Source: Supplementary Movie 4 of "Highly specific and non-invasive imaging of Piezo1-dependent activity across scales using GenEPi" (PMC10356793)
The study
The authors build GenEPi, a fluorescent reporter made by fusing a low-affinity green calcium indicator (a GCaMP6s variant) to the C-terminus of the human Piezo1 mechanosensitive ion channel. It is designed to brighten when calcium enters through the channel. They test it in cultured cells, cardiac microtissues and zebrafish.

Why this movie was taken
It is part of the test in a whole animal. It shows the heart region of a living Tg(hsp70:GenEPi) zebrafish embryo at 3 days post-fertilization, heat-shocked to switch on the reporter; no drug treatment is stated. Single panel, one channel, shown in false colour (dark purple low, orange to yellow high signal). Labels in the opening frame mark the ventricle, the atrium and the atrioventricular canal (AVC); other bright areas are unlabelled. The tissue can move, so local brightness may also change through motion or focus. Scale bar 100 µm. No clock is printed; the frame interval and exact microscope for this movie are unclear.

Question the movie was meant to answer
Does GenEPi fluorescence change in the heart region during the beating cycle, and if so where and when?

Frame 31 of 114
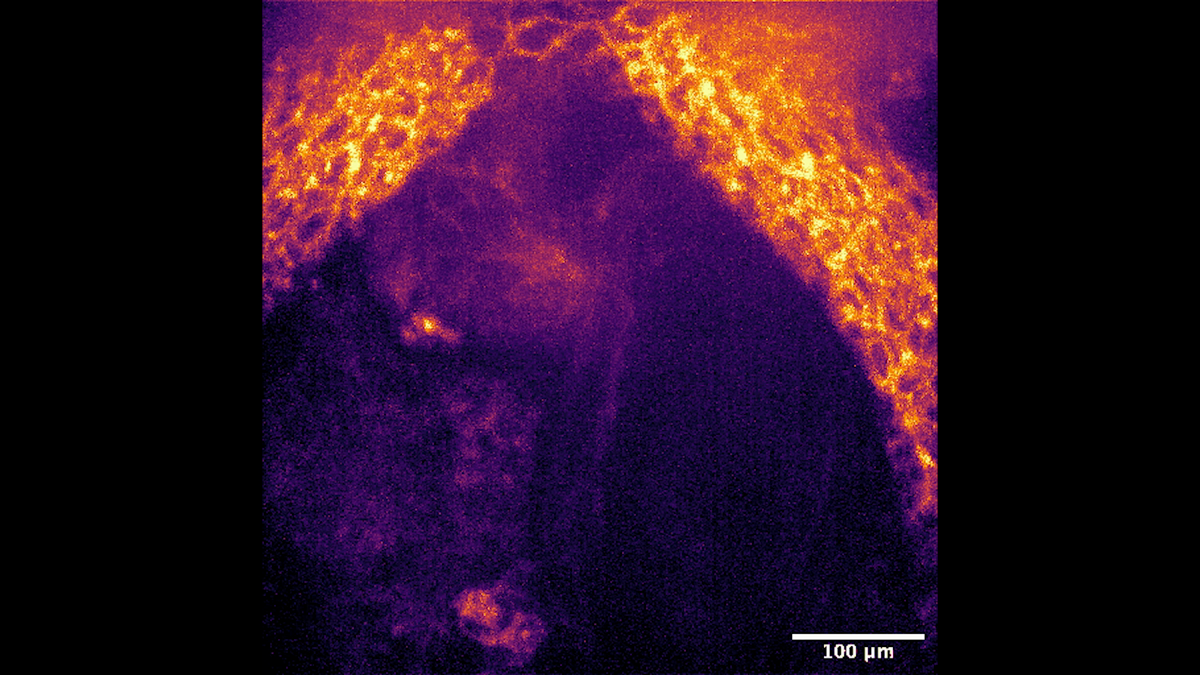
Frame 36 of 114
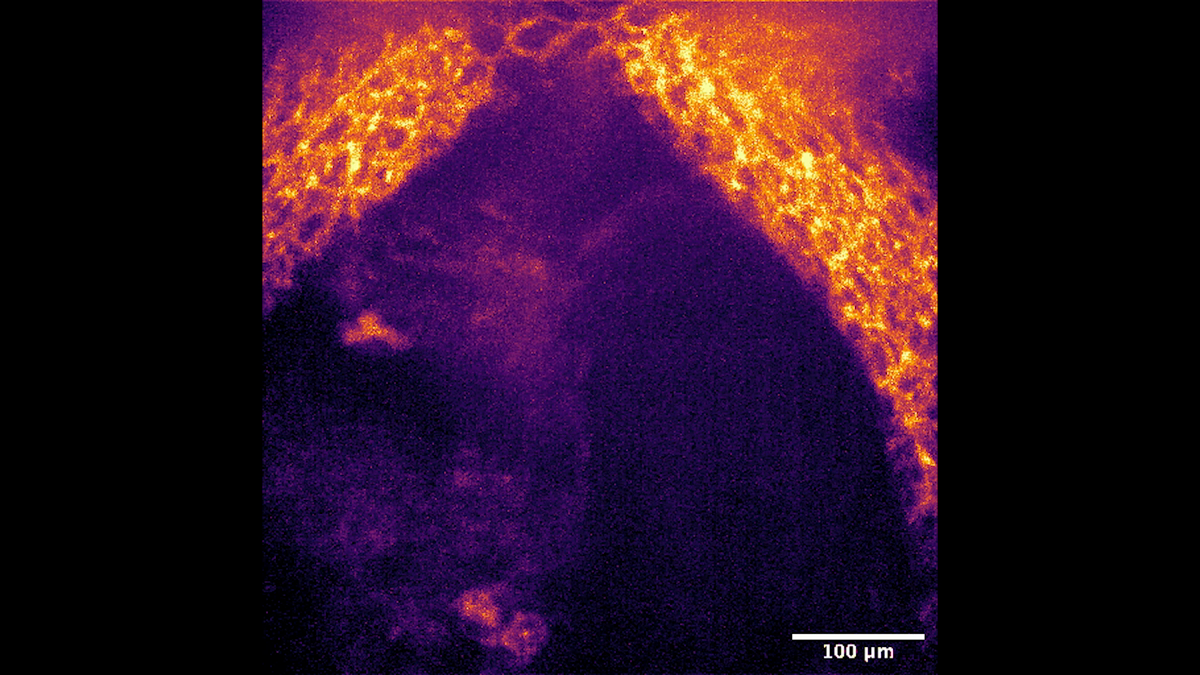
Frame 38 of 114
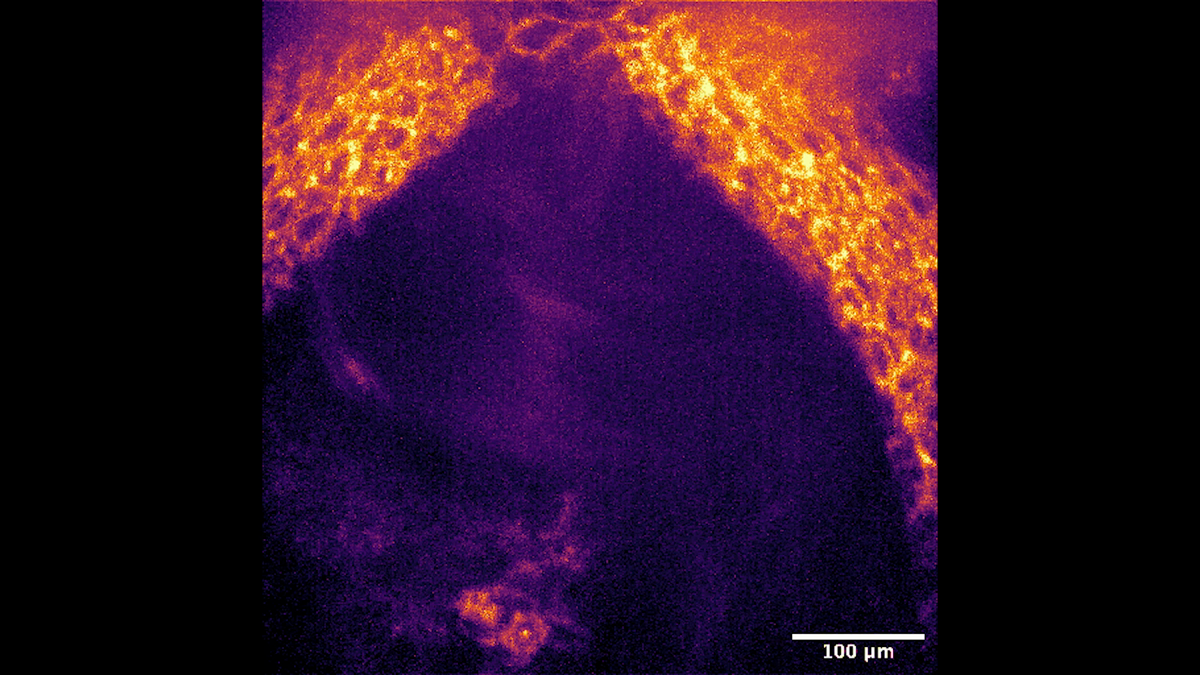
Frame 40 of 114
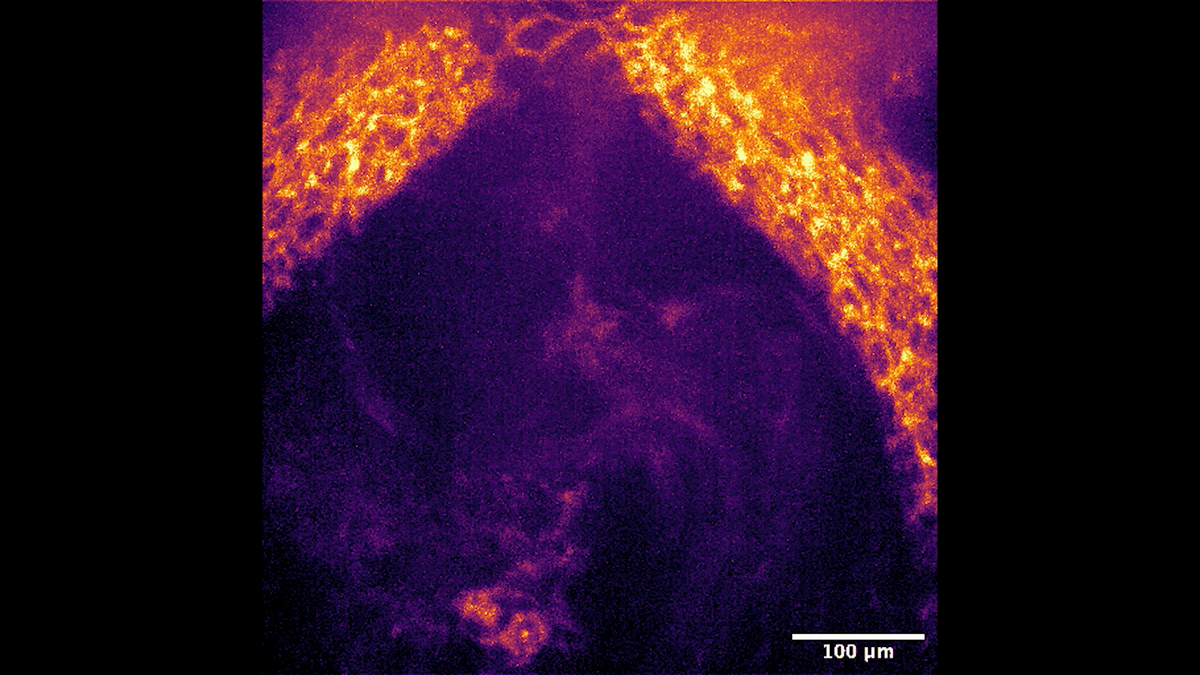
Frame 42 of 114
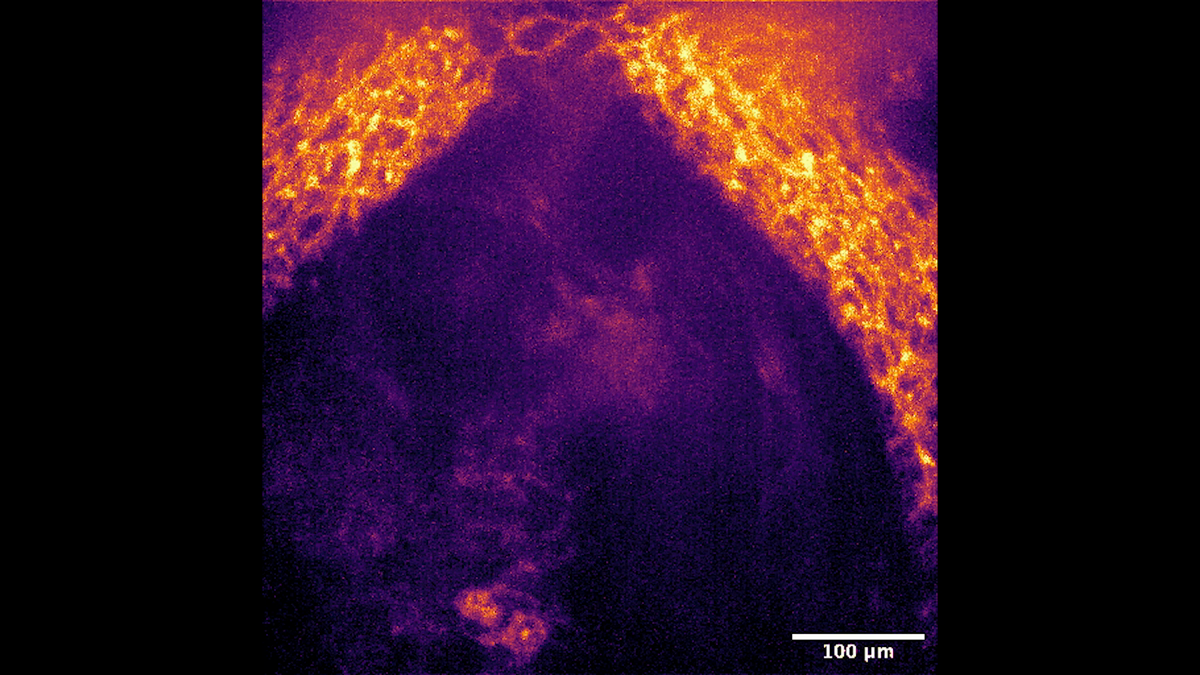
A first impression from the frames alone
AVC signal shows hysteresis: nearly the same place, very different brightness in the two halves of the beat. Seen: the AVC passes through almost the same in-plane position twice, as a dim oblique streak when filling begins (38) and as a bright oblique body when the ventricle starts to contract (46). By eye the positions agree within roughly 10 µm, yet the signal is at its lowest in 38 and near its highest in 46. In-plane position alone therefore cannot set the brightness. Inference: something tied to cycle phase must differ. It could be Piezo1-linked calcium entry, tissue thickness, or depth along a three-dimensional loop. This tests the motion explanation more sharply than the overall rise and fall does, but it rests on one beat, and the shape of the tissue also differs.

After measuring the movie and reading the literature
Heart canal brightness loop is not canal-specific
In one filmed fish heartbeat the canal between the chambers is dimmer early in filling than when it returns to nearly the same image position, but at the closest position matches the rest of the heart dims by about as much, so the difference is not special to the canal; changing tissue thickness and focus is the likeliest cause, though the movie cannot test it.

What the movie cannot do comes first. It has one colour, one plane and, in truth, one heartbeat: later beats are replays, sharing pixel noise at 0.73-0.98 where different frames share about 0.2. No reference dye, depth, second fish or Piezo1-loss heart is available, so the cause of any brightness change is untested.

What is seen: the atrioventricular canal is dimmest at frame 38, as filling begins, and nearly brightest at 46, as the ventricle contracts (66 v 103 units, noise about 2). The reader put the two positions within 10 um; they are 19-28 um apart. Closer matches exist, and in 3 of 3 pairs within 10 um the later passage is brighter, 1.3-1.7-fold depending on the measure. So a modest loop is present in this beat, and in-plane position alone does not fix canal brightness.

The useful test is whether this is private to the canal. In the same 3 of 3 pairs, heart tissue more than 76 um away brightens almost equally; dividing by it leaves 0.78-1.12. Ventricle and atrium each brighten as they contract and both are dim near frame 38. I infer that contracting walls place more labelled tissue in or near focus and stretched walls less. I put this at 70%, down from my first estimate, because some results oppose it. Two slightly looser pairs, 36/47 and 37/47, keep a canal excess of 1.17-1.54 and their texture matches well, as does 38/46, whose excess (1.2-1.3) vanishes only with another background choice. Texture in the 3 closest pairs is at the null level, so the same cells may not be compared. A two-chamber model fits well but so do time-shifted traces. Heart-wide calcium would also pass the rest-of-heart test.

The paper plots canal signal against phase, not position: two peaks, lost with BDM, beside a flatter mCherry trace from other fish. BDM stops motion as well. Whole-canal boxes in this movie give one peak. A reviewer raised motion, citing this movie, and accepted the mCherry normalisation. Nearest outside work used a calcium-blind construct to isolate motion, and depth-projected endothelial GCaMP found the canal equally bright in diastole and systole.

Verdict: a real display-level difference in one beat, not shown to be canal-specific, most likely geometric. It is a caution about this movie rather than a finding about Piezo1.

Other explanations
1. Heart-wide, beat-locked calcium seen by the reporter (Piezo1-linked or via cardiomyocyte channels), about 15%. For: distant heart moves in parallel; chamber calcium alternates with the beat in ratiometric work. Against: compaction predicts the same timing; the authors report nifedipine and ATP controls in cells, contested by a reviewer.
2. Canal-specific Piezo1 calcium, about 8%. For: 36/47 and 37/47 excess; authors' BDM trace flat and mCherry much flatter. Against: BDM stops motion too; 0 of 3 pairs within 10 um show a clear excess (0.78-1.12); other fish used for mCherry.
3. Different tissue at the two passages: cannot be dismissed for the 3 close pairs (texture at null level), disfavoured for 38/46, 36/47 and 37/47.
4. Motion blur: minor; sharpness per brightness at 38 is not lower than at 46.
5. Lamp, bleaching: excluded as main cause by static skin. Display gamma is unknown, so ratios are display ratios.

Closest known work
Nearest: PMC10356793 (opened; source and its peer review): same reporter, canal and movie; phase-dependent AVC brightness and the motion objection are already there. Left as new: a position-matched comparison in one beat, the replay of that beat, and the finding that 3 of 3 close matches track the rest of the heart. These are checks on the data, not new biology.
PMC8771564 (opened): ratiometric Twitch-4 in beating 3-dpf hearts with a calcium-insensitive construct whose fluctuations are all motion; hysteresis in ventricular-v-atrial calcium and calcium-v-shortening. Differs: ratiometric, chambers, not AVC position.
PMC9839778 (opened): endothelial GCaMP6s at 78 hpf, depth-projected; AVC high in diastole and systole without significant difference. Differs: cytosolic sensor, endothelium only, two states.
PMC11118826 (passages): fixed-ROI motion artefact, ratiometric remedy.
PMC13101866 (passages): GenEPi line as Piezo1 overexpression; no beat-phase trace in passages read.
van Opbergen 2018: cited by the reviewer, not found in my search, not read.

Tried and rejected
Replication over beats: copies. 38/46 as a ~10 um match: 19-28 um (10, 16). My earlier statement that tissue differs in view: narrowed, since with 53 null pairs it is unresolved for the 3 close pairs and 38/46, 36/47, 37/47 score above most nulls (37). Chamber model as proof of compaction: downgraded by shifted and reversed traces (29). In-plane compaction with conserved light: rejected, disc total halves (16). Lamp and bleaching: rejected (16). Limits: AVC positions hand-seeded; tracker of the ventricular cluster jumps between 45 and 46; background choice changes 38/46 excess from 1.2-1.3 to about 1.0 (37).

